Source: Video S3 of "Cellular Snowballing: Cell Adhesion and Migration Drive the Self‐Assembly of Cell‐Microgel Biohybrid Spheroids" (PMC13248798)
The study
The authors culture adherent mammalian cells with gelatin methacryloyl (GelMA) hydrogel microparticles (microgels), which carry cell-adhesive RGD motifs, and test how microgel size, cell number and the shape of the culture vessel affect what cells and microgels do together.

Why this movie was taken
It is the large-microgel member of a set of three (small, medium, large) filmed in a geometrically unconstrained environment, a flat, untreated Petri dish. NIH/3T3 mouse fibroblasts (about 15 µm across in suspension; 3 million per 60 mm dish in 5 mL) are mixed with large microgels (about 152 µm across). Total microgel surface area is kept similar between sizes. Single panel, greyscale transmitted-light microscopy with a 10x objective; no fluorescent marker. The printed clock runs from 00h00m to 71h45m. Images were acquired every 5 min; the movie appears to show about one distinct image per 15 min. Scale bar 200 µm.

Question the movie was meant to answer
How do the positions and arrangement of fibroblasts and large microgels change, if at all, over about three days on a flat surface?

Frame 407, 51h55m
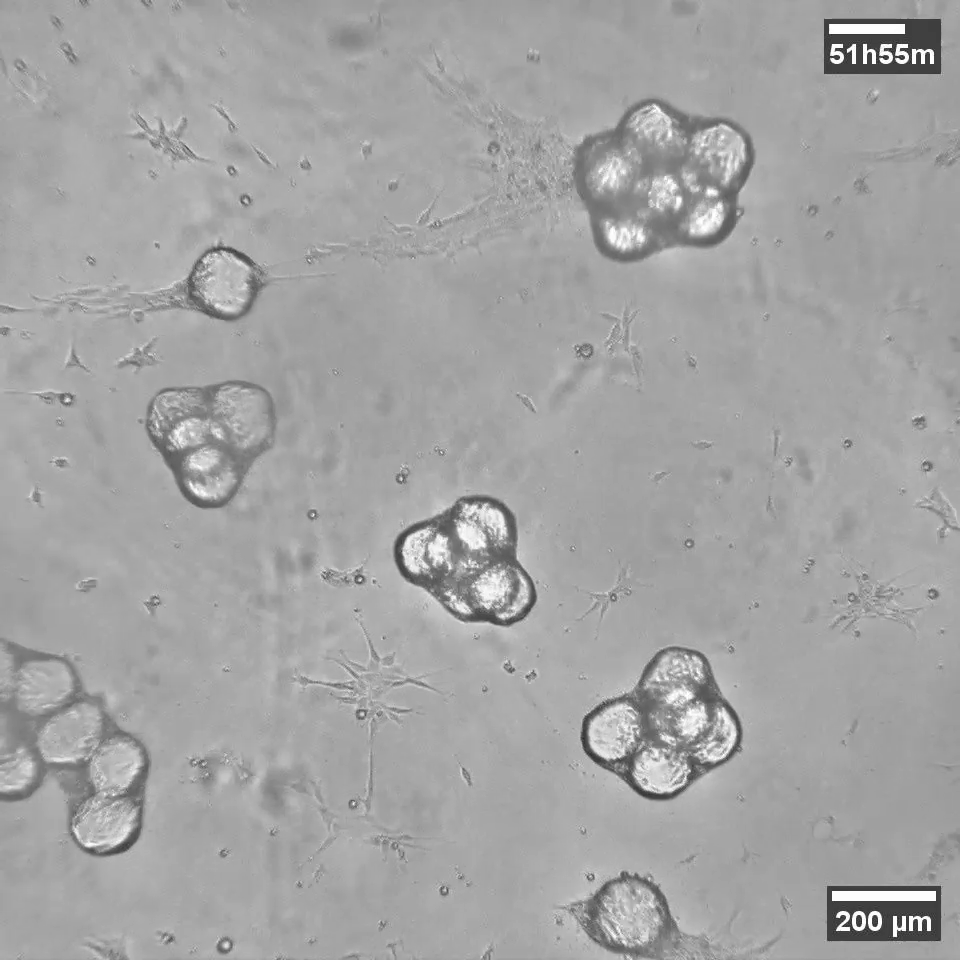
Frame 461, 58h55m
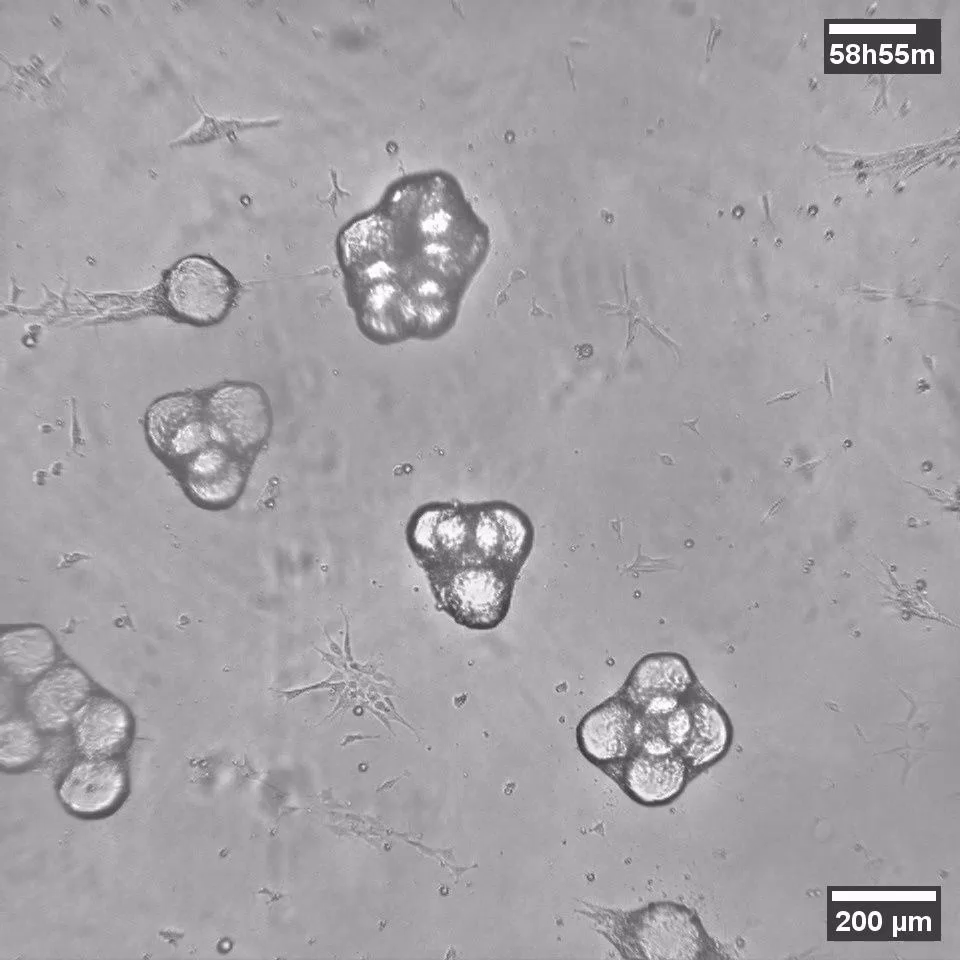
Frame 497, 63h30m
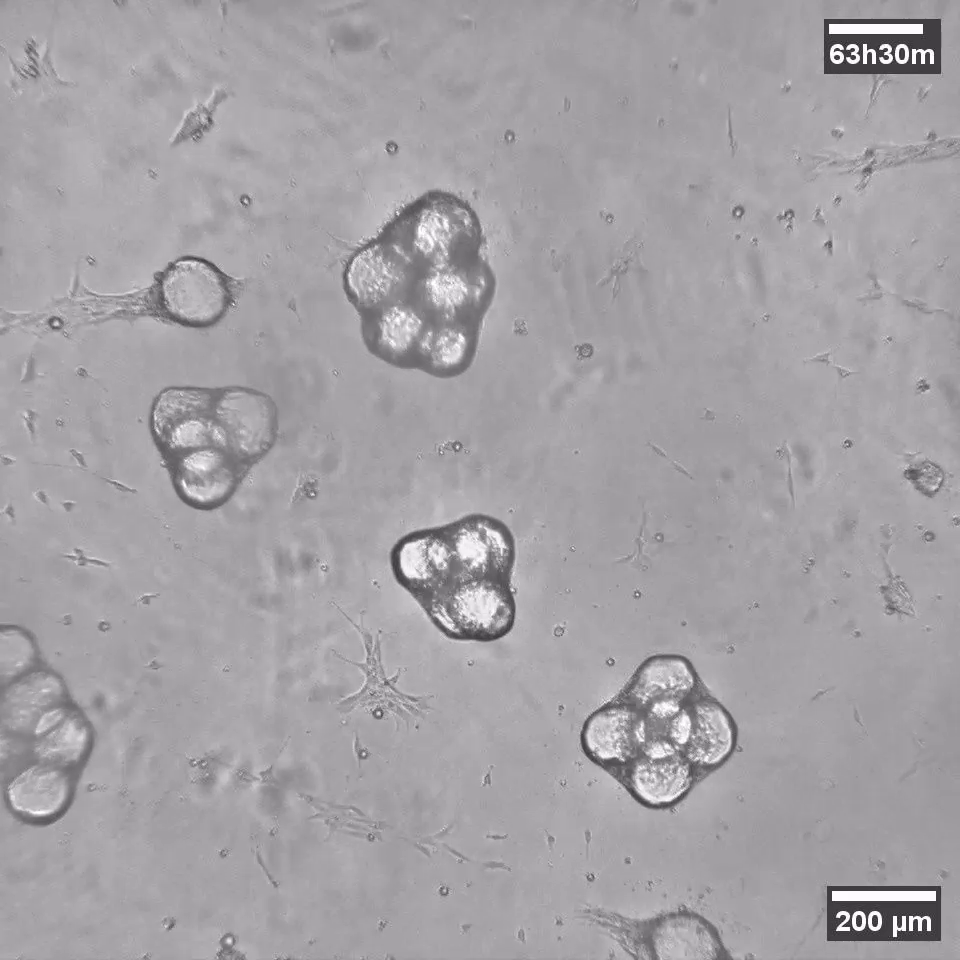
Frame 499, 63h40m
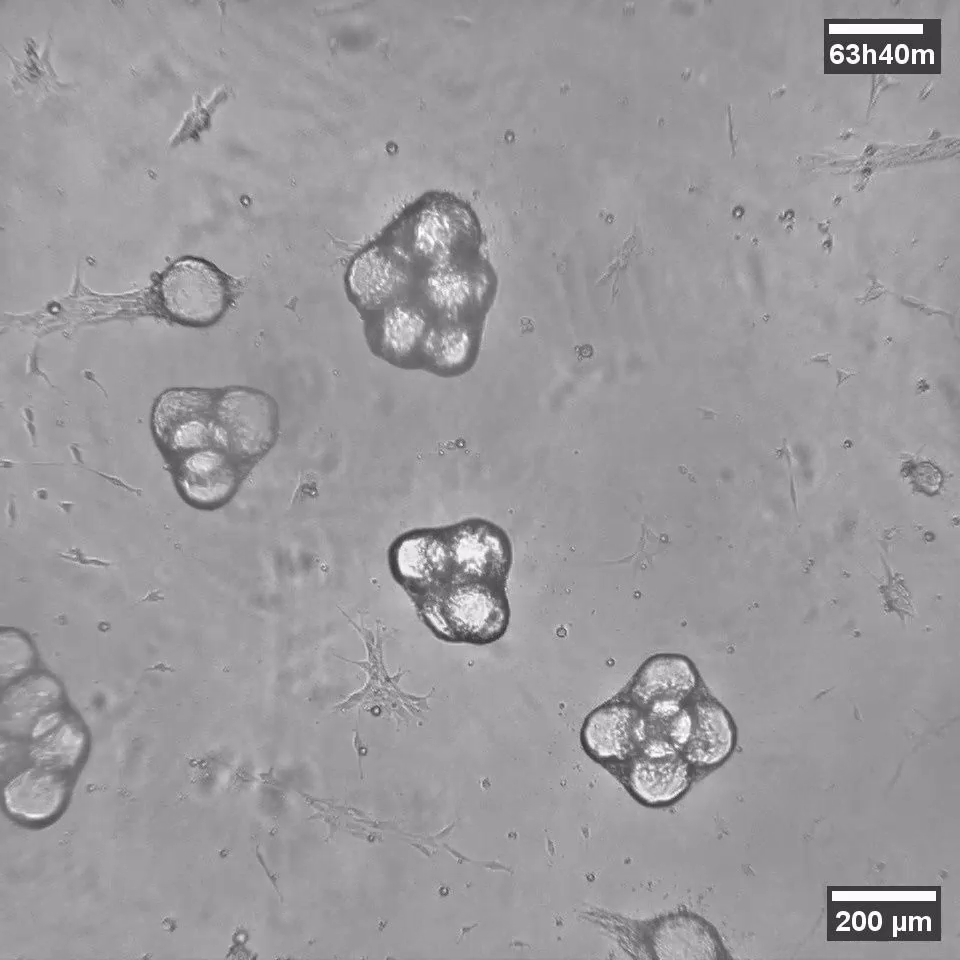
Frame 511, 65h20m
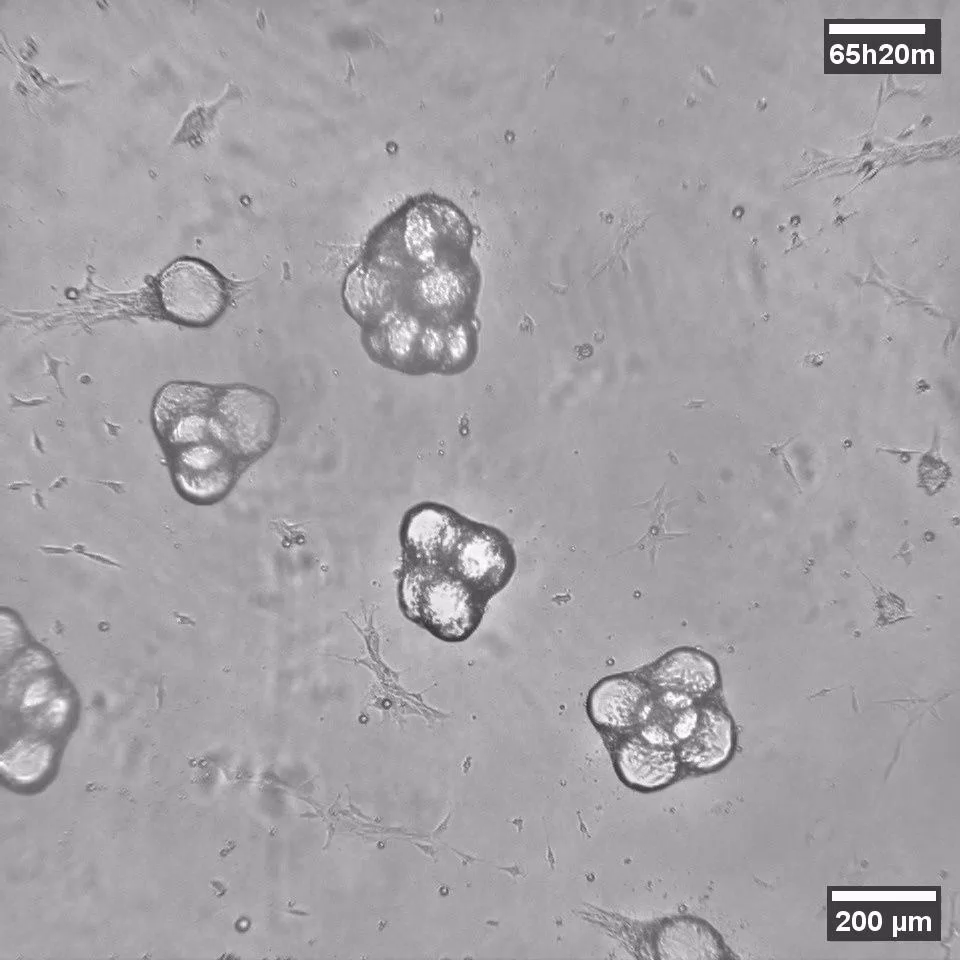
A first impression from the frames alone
The rosette appears to move by hauling on, rolling over and taking up its own anchor, then growing a new fringe. Seen: the rosette creeps toward a narrowing cell fan and then moves about 310 µm between 55h25m and 56h30m. It pauses with the remaining spread cells along its lower edge, and moves sideways over them by 58h20m. Few fan cells remain visible on the dish, and new processes fringe another rim from about 61h05m. Inference: this may be a cycle of anchoring, pulling, rolling over the anchor and re-anchoring, by which a passive gel load is carried and gathers dish cells as it goes. Only one cycle is seen, and the new fringe pulls weakly at best.

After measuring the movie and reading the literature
Cell anchors haul a gel cluster in bursts
A cluster of gel beads bound by fibroblasts moved across the dish in bursts toward cells still spread on the plastic; one of its three bursts followed the visible loss of a cord on the far side, and spheroids without any gel made a similar leap.

Some tests this story needs cannot be run. The cells are unlabelled, nothing was cut and no force was measured, so tension, cause and the fate of the anchor cells stay untested.

The movement is real. One rosette of gel beads bound by fibroblasts crossed about 304 µm between 55h25 and 56h30 and about 142 µm between 58h00 and 58h20. In those intervals the other multi-bead clusters moved three pixels or less per step and a patch of dish stayed within half a pixel. In the cell-free control nothing moved.

It was probably hauled by dish-attached cells. From about 35 h it sat between a broad fan of spread cells on its left and a cord on its right. Near 50 h the cord lost contact. The rosette stepped 55 µm toward the fan and then travelled at 51-64 µm/h, against 8-11 µm/h before. Two of three neighbouring clusters did not speed up; the central one did, from 12 to 21 µm/h. As the rosette advanced it came to lie beside and over the remaining cells.

Is letting go the trigger? The count is thin. Loss of an opposing hold came first in one of three fast episodes. In another, the upper fringe went in the same image interval, so the order is unknown. In the largest burst no snap is visible. I put release as the trigger at about 40%.

Gel is not required. In the fibroblast-only movie two linked spheroids leapt along their fan, one by about 590 µm, between consecutive images. A medium-bead cluster moved onto a star of dish cells. That is one event in each of two movies, among four opened; no prior release was seen in either.

The first reader's cycle is only partly supported. Hauling fits. Rolling is suggested by the changing outline, but no bead was followed. Take-up is not shown: the ground was mostly covered, and the part later exposed holds debris. The new fringe is at least partly a separate dish cell that was already nearby, and the rosette then slowed to 4 µm/h. Only one cycle is present.

The paper already credits substrate-attached cells with translating aggregates and plots trajectories for large beads (Figure S11). Figures 1, 2, 3 and S11 mark no fan, cord or burst. A separate study describes cells at a spread margin retracting, detaching and moving into an aggregate (PMC11285874). What is left is one clear cord loss before one speed-up: a modest new case of a known behaviour.

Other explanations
1) The first reader's full cycle of hauling, rolling, taking up and re-anchoring (about 15%). One rosette, one cycle. Rolling: the outline changes but no bead was followed through it. Take-up: the sheet is mostly under the rosette afterwards; ground exposed at frames 541-561 shows debris, not an intact sheet, which fits take-up, death or departure; texture there is high (92%) and uninformative. Against re-anchoring: the fringe is at least partly a local dish cell, and speed falls to 4.1 µm/h.

2) Steady contraction or toppling without release (about 35%): fits the largest burst, where no snap is seen; does not by itself explain the change after cord loss.

3) Medium flow or a knock (about 5% at 55-58 h): neighbours still. It may explain 67h30, when two clusters moved 64 and 25 px together with a colour change; that event is not counted.

4) Splice, drift or focus artefact (below 2%): checks. Passive gel sliding: not seen without cells.

Rivals 1 and 2 overlap with hauling, so the figures do not sum to one.

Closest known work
PMC13248798 (source, opened in parts): nearest. Same: substrate-attached cells translate aggregates by adhesion and contractility; trajectories plotted. Left over: the cord loss before one speed-up, and the leap in its own cell-only control, neither described in the parts read. PMC11285874 (opened, keyword passages): cell aggregates on adhesive micropatterns extend a monolayer whose edge cells protrude, retract, detach and move up and back into the aggregate, cyclically. Same: contraction and detachment of a spread margin, with dish cells seen joining an aggregate, which makes the take-up idea known in kind. Differs: fixed position, soft gel substrate, no bead cargo, no translocation in the passages read. Not opened, abstract openings only: PMC9977464 (collective detachment into spheroids), PMC13582311 (microcarrier clumping). Running or stick-slip aggregates are a lead from memory; the search did not bring them up.

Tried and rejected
Against my reading: no release seen in the largest burst; one neighbour also sped up; no release seen beforehand in Videos 2 and 5. Failed or dropped: first segmentation (no output); automatic jump finder, which made false matches in the cell-free movie of up to 99 px, so its counts are not used and the Video 2 step rests on a check as well; single-bead jumps of 10-16 px, which are mask changes; the 67h30 two-cluster move as evidence; texture as a test of uptake. An earlier draft put the hauling-plus-release account at 75%; splitting it lowered release to 40%.

